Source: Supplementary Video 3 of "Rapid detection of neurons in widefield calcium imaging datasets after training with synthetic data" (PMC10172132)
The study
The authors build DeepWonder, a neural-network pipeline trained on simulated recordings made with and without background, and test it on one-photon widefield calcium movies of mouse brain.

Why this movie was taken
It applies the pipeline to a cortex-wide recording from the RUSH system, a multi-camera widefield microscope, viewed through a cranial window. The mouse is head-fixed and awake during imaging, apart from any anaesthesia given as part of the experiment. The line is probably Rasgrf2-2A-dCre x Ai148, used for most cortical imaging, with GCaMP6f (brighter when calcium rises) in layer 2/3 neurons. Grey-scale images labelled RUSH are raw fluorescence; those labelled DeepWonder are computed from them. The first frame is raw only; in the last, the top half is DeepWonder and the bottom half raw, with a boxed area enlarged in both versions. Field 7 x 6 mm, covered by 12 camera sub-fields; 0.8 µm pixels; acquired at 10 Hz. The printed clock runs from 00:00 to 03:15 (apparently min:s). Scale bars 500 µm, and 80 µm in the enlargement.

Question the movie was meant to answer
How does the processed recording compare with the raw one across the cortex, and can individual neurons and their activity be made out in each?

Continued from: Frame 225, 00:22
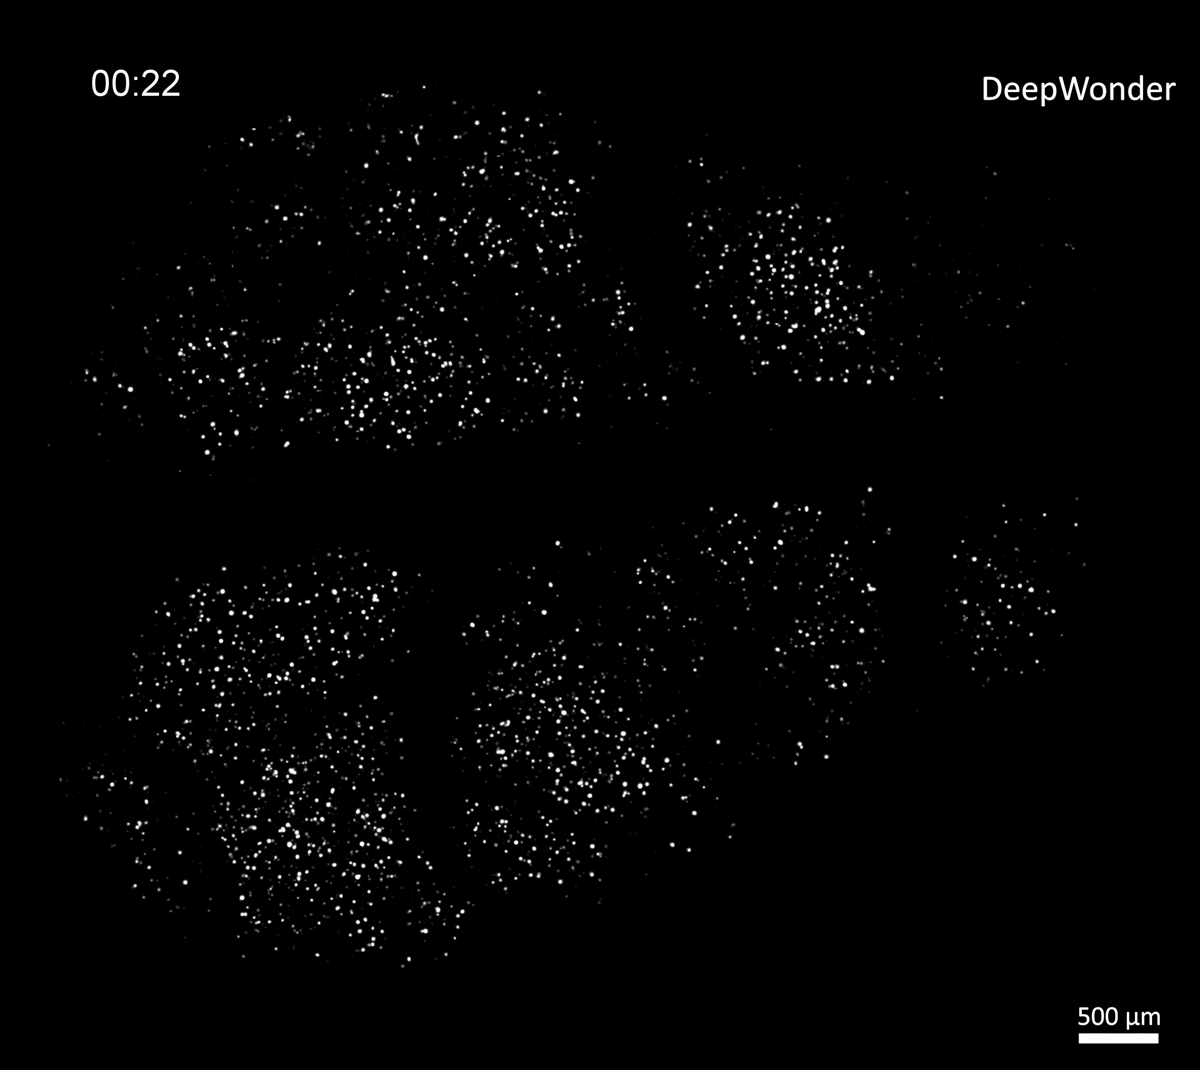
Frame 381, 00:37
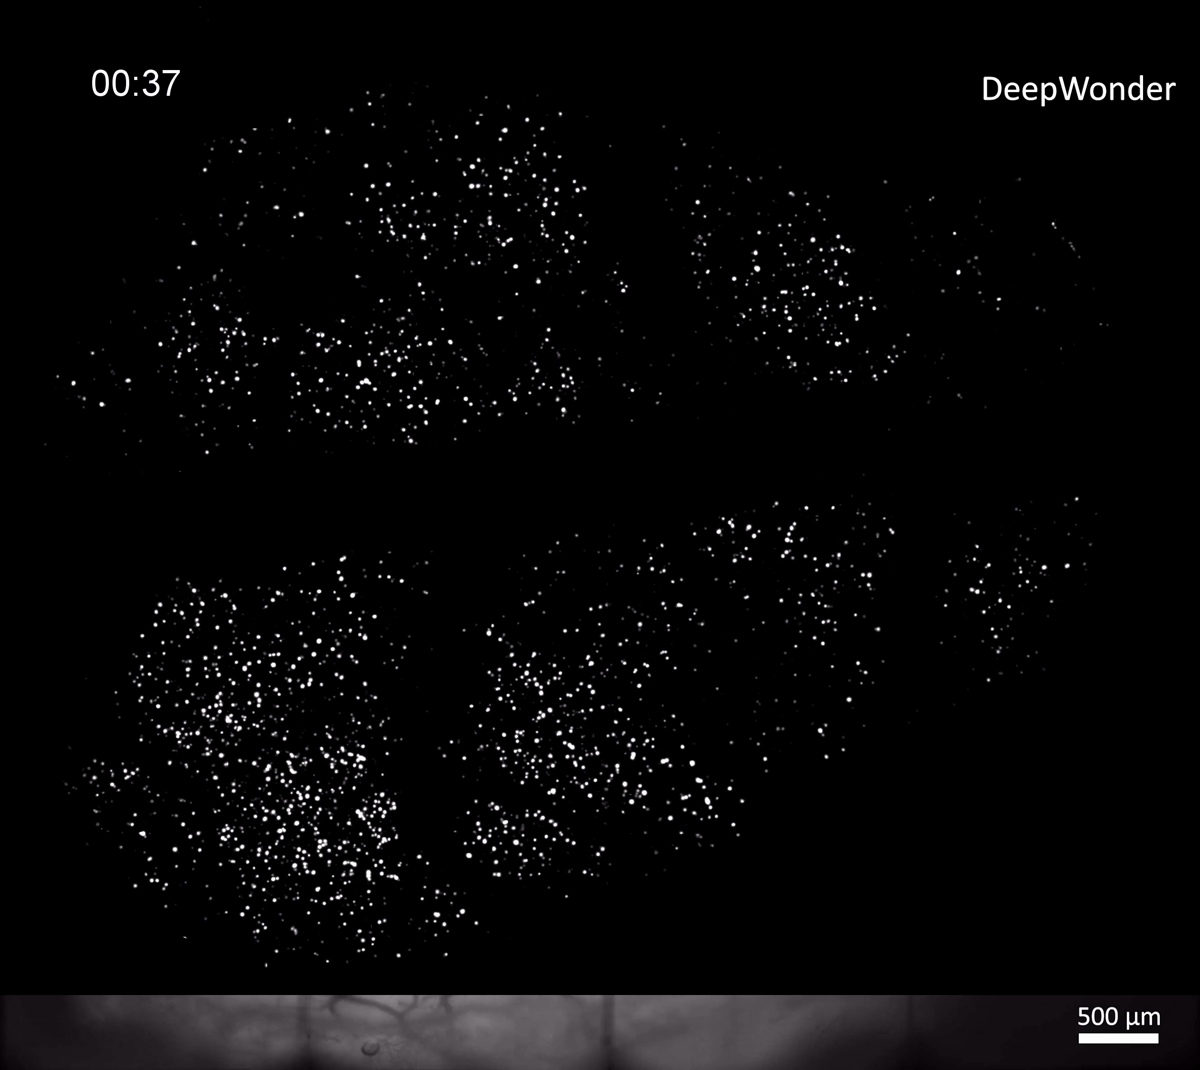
Over these 15 s, layer 2/3 activity probably combines local shifts with brief rises shared by both hemispheres, while the map of crowded fields holds. In the less crowded hemisphere, the compact group beyond the thick vein strengthens around 00:27, peaks near 00:31 and falls by nearly half by 00:37. The lateral patch of the denser hemisphere climbs in steps, around 00:27 and again around 00:34, and ends brighter than it began. Against this background, nearly every field in both hemispheres brightens together within about half a second near 00:31, and several brighten again near 00:33. Input reaching both sides, by the callosum, thalamus or an arousal signal, could add such shared moments to local firing. A single brief GCaMP6f transient would fade sooner than the elevations lasting seconds, so those probably reflect repeated firing or neighbours taking turns, although drifting focus or computation could contribute.

The bands along the sinus and large veins stay empty throughout, making light absorption by blood likelier than a pause in firing. A short streak appears in the cell-poor far end of the less crowded hemisphere and remains at 00:37; it may be a neurite or a vessel-edge residue. The raw strip returning at the lateral margin shows glow and vessels but no clear somata, and marks a change of display, not of activity.

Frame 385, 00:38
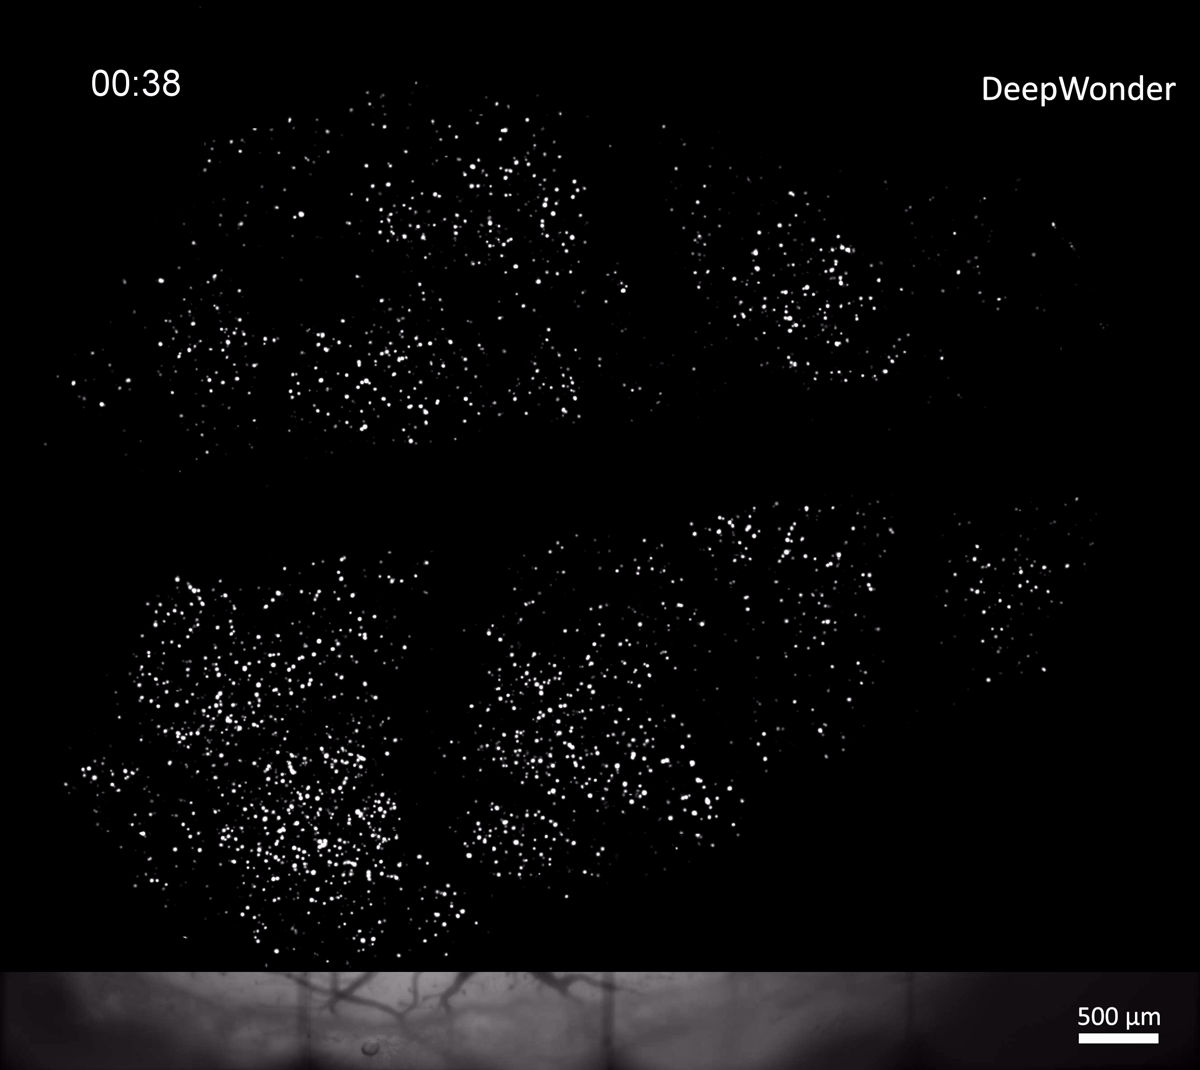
Layer 2/3 neurons mostly hold their calcium levels over less than half a second, with turnover confined to scattered cells. In the denser hemisphere, the tight group in the second crowded field, on the side facing the broad empty band, keeps nearly all its bright somata. Across that band, a few cells near the midline edge of the lateral patch brighten, while the patch's crowded core stays bright. Spikes starting in a few cells, while calcium is slowly cleared in the rest, would explain so small a change, though computational fluctuation remains possible. No surge joins the hemispheres.

The short streak in the other hemisphere's cell-poor end is fainter, weakening a fixed residue as its explanation without settling its identity.

The widening raw strip exposes branching vessels just beyond the lateral patch. The tissue glows between these branches, yet no clear somata stand out in raw form, so absorption by visible vessels alone cannot explain their absence there.

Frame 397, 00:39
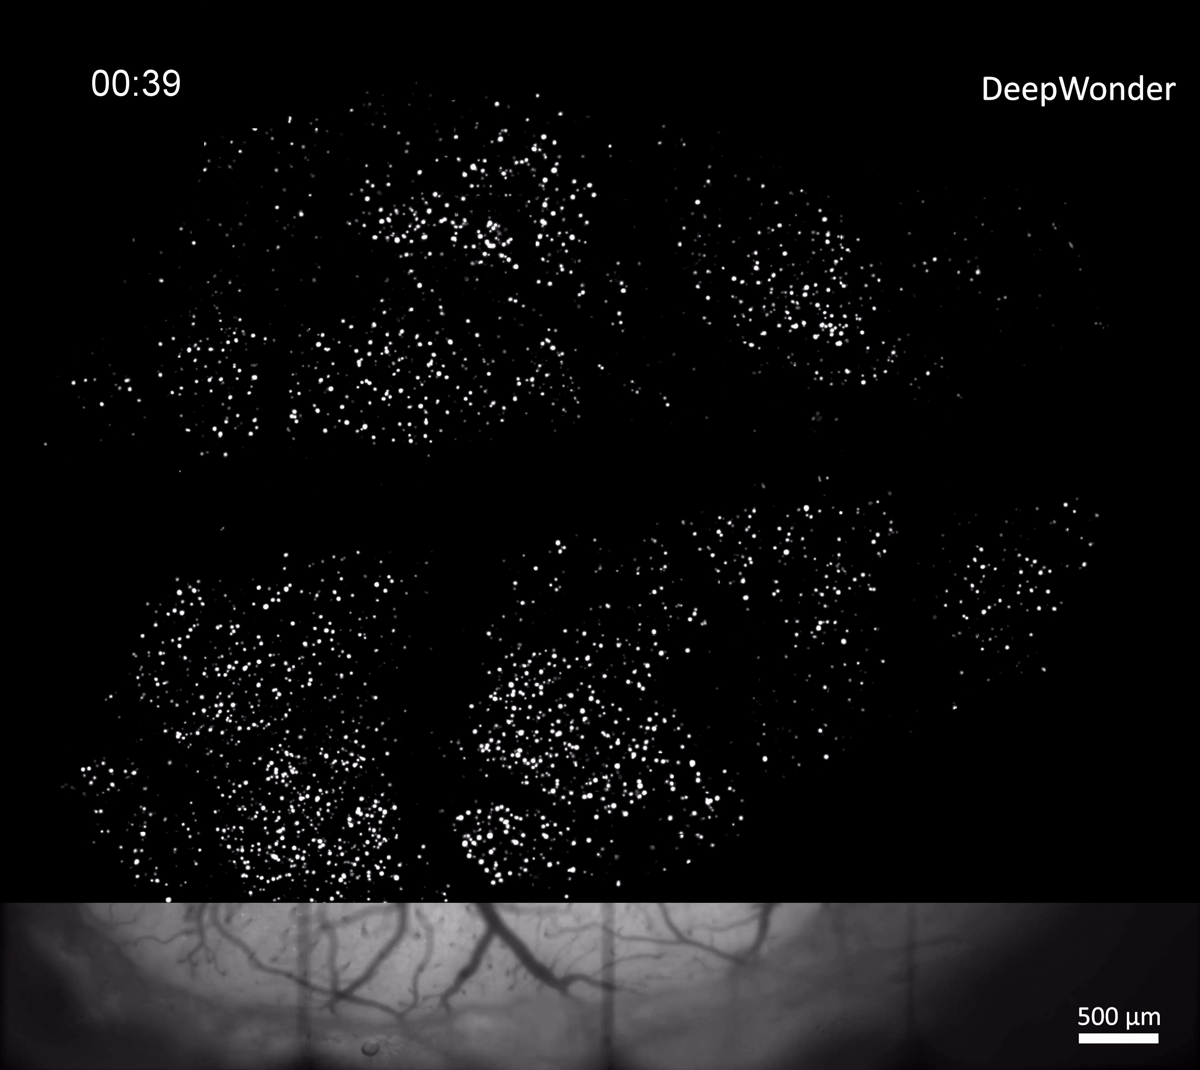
Layer 2/3 populations in both hemispheres probably raise their calcium together here, starting within half a second and still climbing a second later. In the denser hemisphere, the second crowded field brightens by about half, and its tight group beside the broad empty band leads. In the opposite hemisphere, the lateral crowded field brightens by about 70% over the same interval, and the field beside the sinus gains more modestly. The rise is fast enough for GCaMP6f reporting bursts of spikes. The raw glow in the returning strip also begins to rise, by about 2%, so the surge is not merely a product of the computation. Callosal exchange, shared thalamic input or a change in arousal could link the two sides. The visible part of the large lateral patch does not join in, arguing against a uniform brightness change.

The returning raw strip reveals a thick, forked vein in line with the broad empty band, supporting absorption by blood. It also replaces somata resolved at 00:38, which have merged back into the glow rather than fallen silent.

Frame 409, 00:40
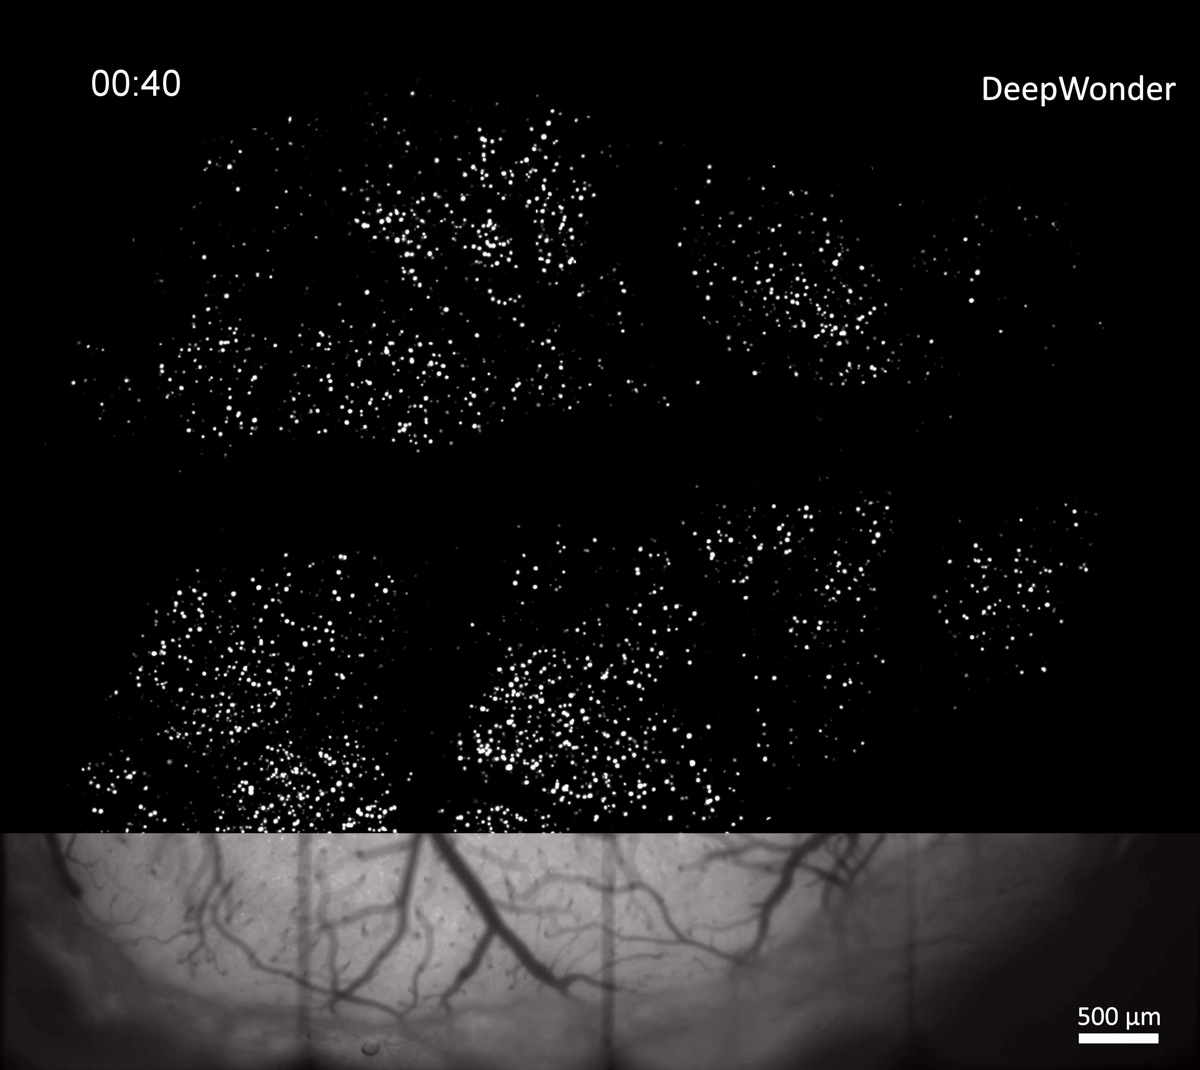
Layer 2/3 neurons on both sides keep gaining calcium, so the rise that began at 00:39 is still shared. In the denser hemisphere, the tight group beside the broad empty band and the second field around it grow brighter to about 00:40, and the outermost island follows. In the opposite hemisphere, the lateral crowded field also climbs to its strongest so far, although its leading cells change: a few somata on its medial side brighten, then others on the side facing the thick vein. The group beyond that vein gains briefly and then eases, and the sinus-side field levels off. New cells recruited while earlier ones decay would keep the populations rising as individuals turn over. The raw glow along the lateral margin crests about 4% above its starting level at 00:40 and then begins to fall, which fits many neurons and their neuropil taking part.

The widening raw strip shows two veins converging on the broad empty band, which helps explain why it is wider than either vessel alone. Between the veins, the tissue glows almost evenly with only faint pale specks, where dense somata were resolved a second earlier.

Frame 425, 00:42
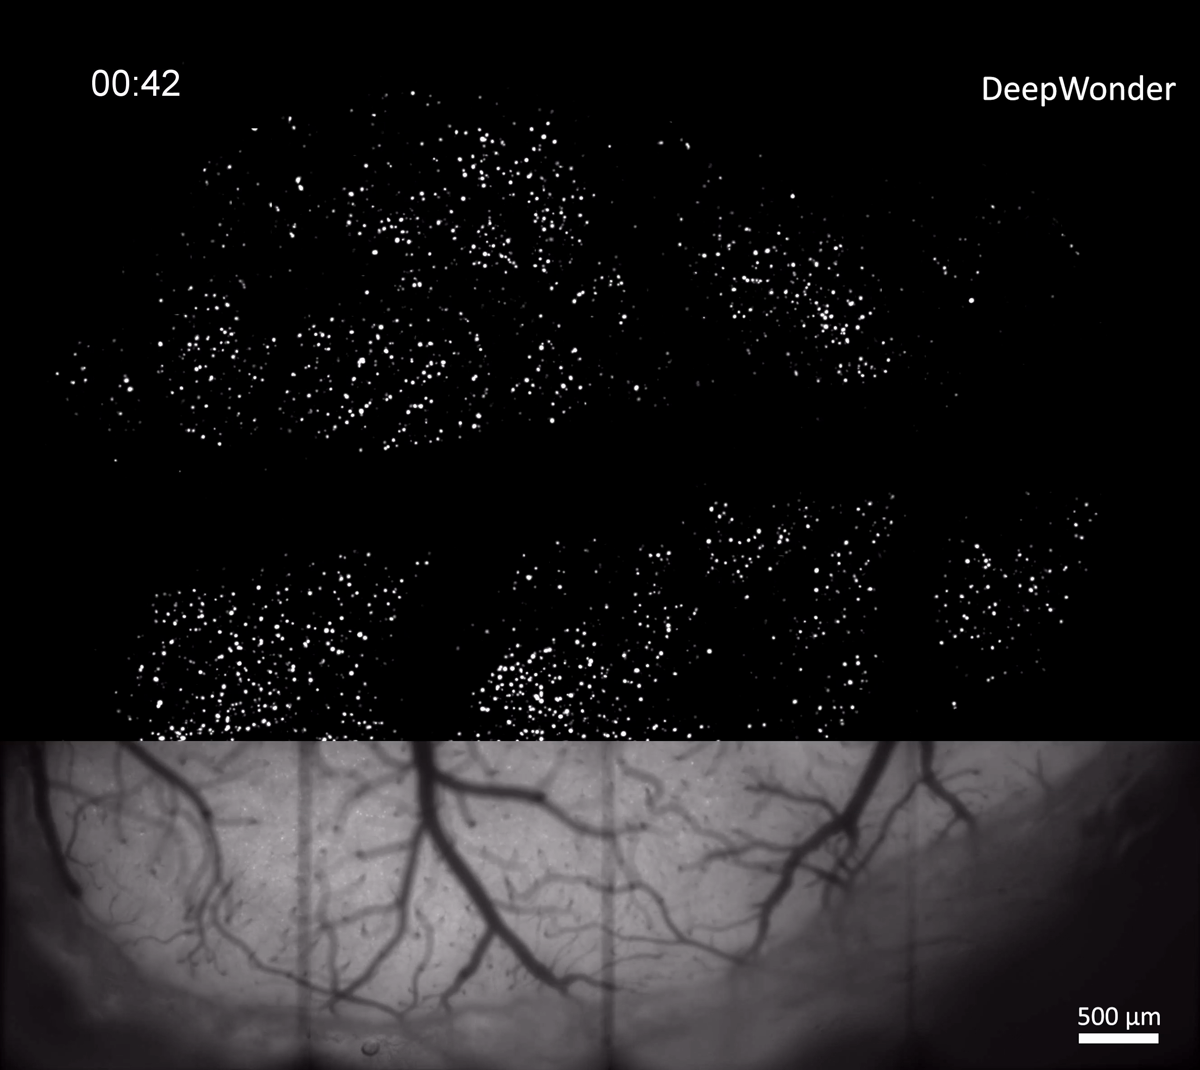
Layer 2/3 neurons raised at 00:39 are now calming on both sides, fastest in the fields that rose most. In the hemisphere opposite the denser one, the lateral crowded field loses about a third of its brightness, and the sinus-side field and the group beyond the thick vein ease slightly, although a compact knot in that group stands out on the side nearer the sinus. In the denser hemisphere, the tight group beside the broad empty band eases by about a tenth before the raw strip covers it, while nearby cells in the second field stay bright and the visible part of the lateral patch holds. The raw glow along the lateral margin returns to its level before the surge. Spiking that ends at slightly different times, followed by calcium clearance, would explain this decline, and the matching fall in raw light makes a purely computational change unlikely.

The two veins now join into one trunk along the empty band. A side branch matches the narrow gap at 00:40 within the second field, and another vein matches a gap in the lateral patch, further supporting blood as what hides these cells.

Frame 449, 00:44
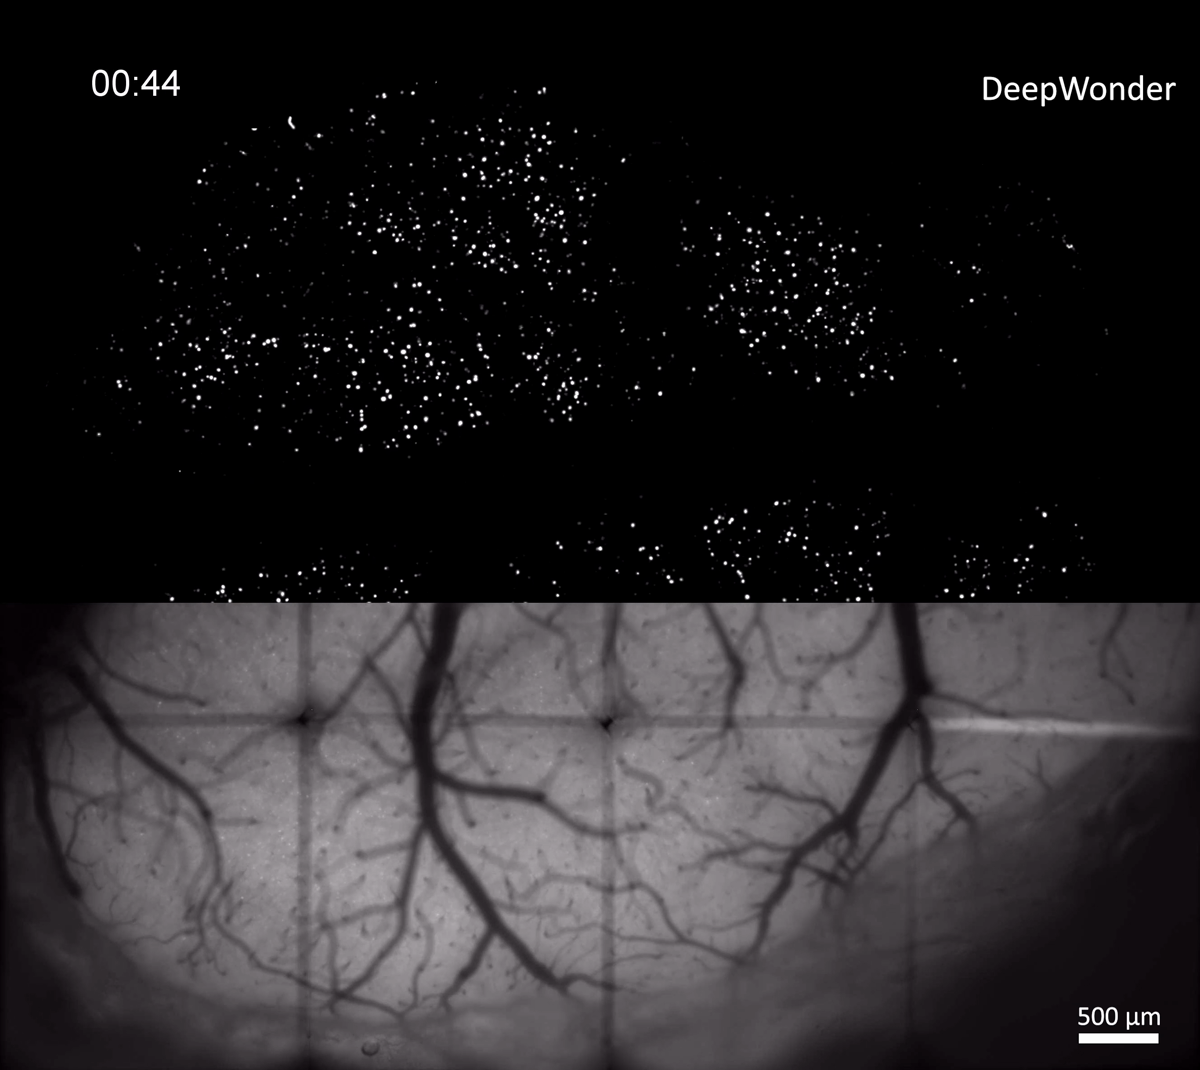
Layer 2/3 neurons probably hand activity from one small group to another over these two seconds, as the shared rise dies away. In the less crowded hemisphere, the compact knot beyond the thick vein loses about a third of its brightness while cells beside it brighten, leaving the group more even. Within the main fields, part of the lateral population dims while some cells nearer the sinus, including a small cluster toward the thick vein, brighten. Firing that ends in some cells as others start would explain this redistribution, although the computation may exaggerate it. A short curved streak also appears at the lateral margin; its shape suggests a neurite or vessel-edge residue rather than a soma.

In the denser hemisphere, the raw glow along the lateral margin sinks a further few percent, as expected if neuropil calcium is still clearing, though a slower increase in blood volume would darken it too. A compact group beside the broad empty band stays bright until the raw strip covers it. Raw tissue now shows a thick vein along the gap before the outermost island and a smaller one near a sparse strip in the second field, again fitting absorption by blood.

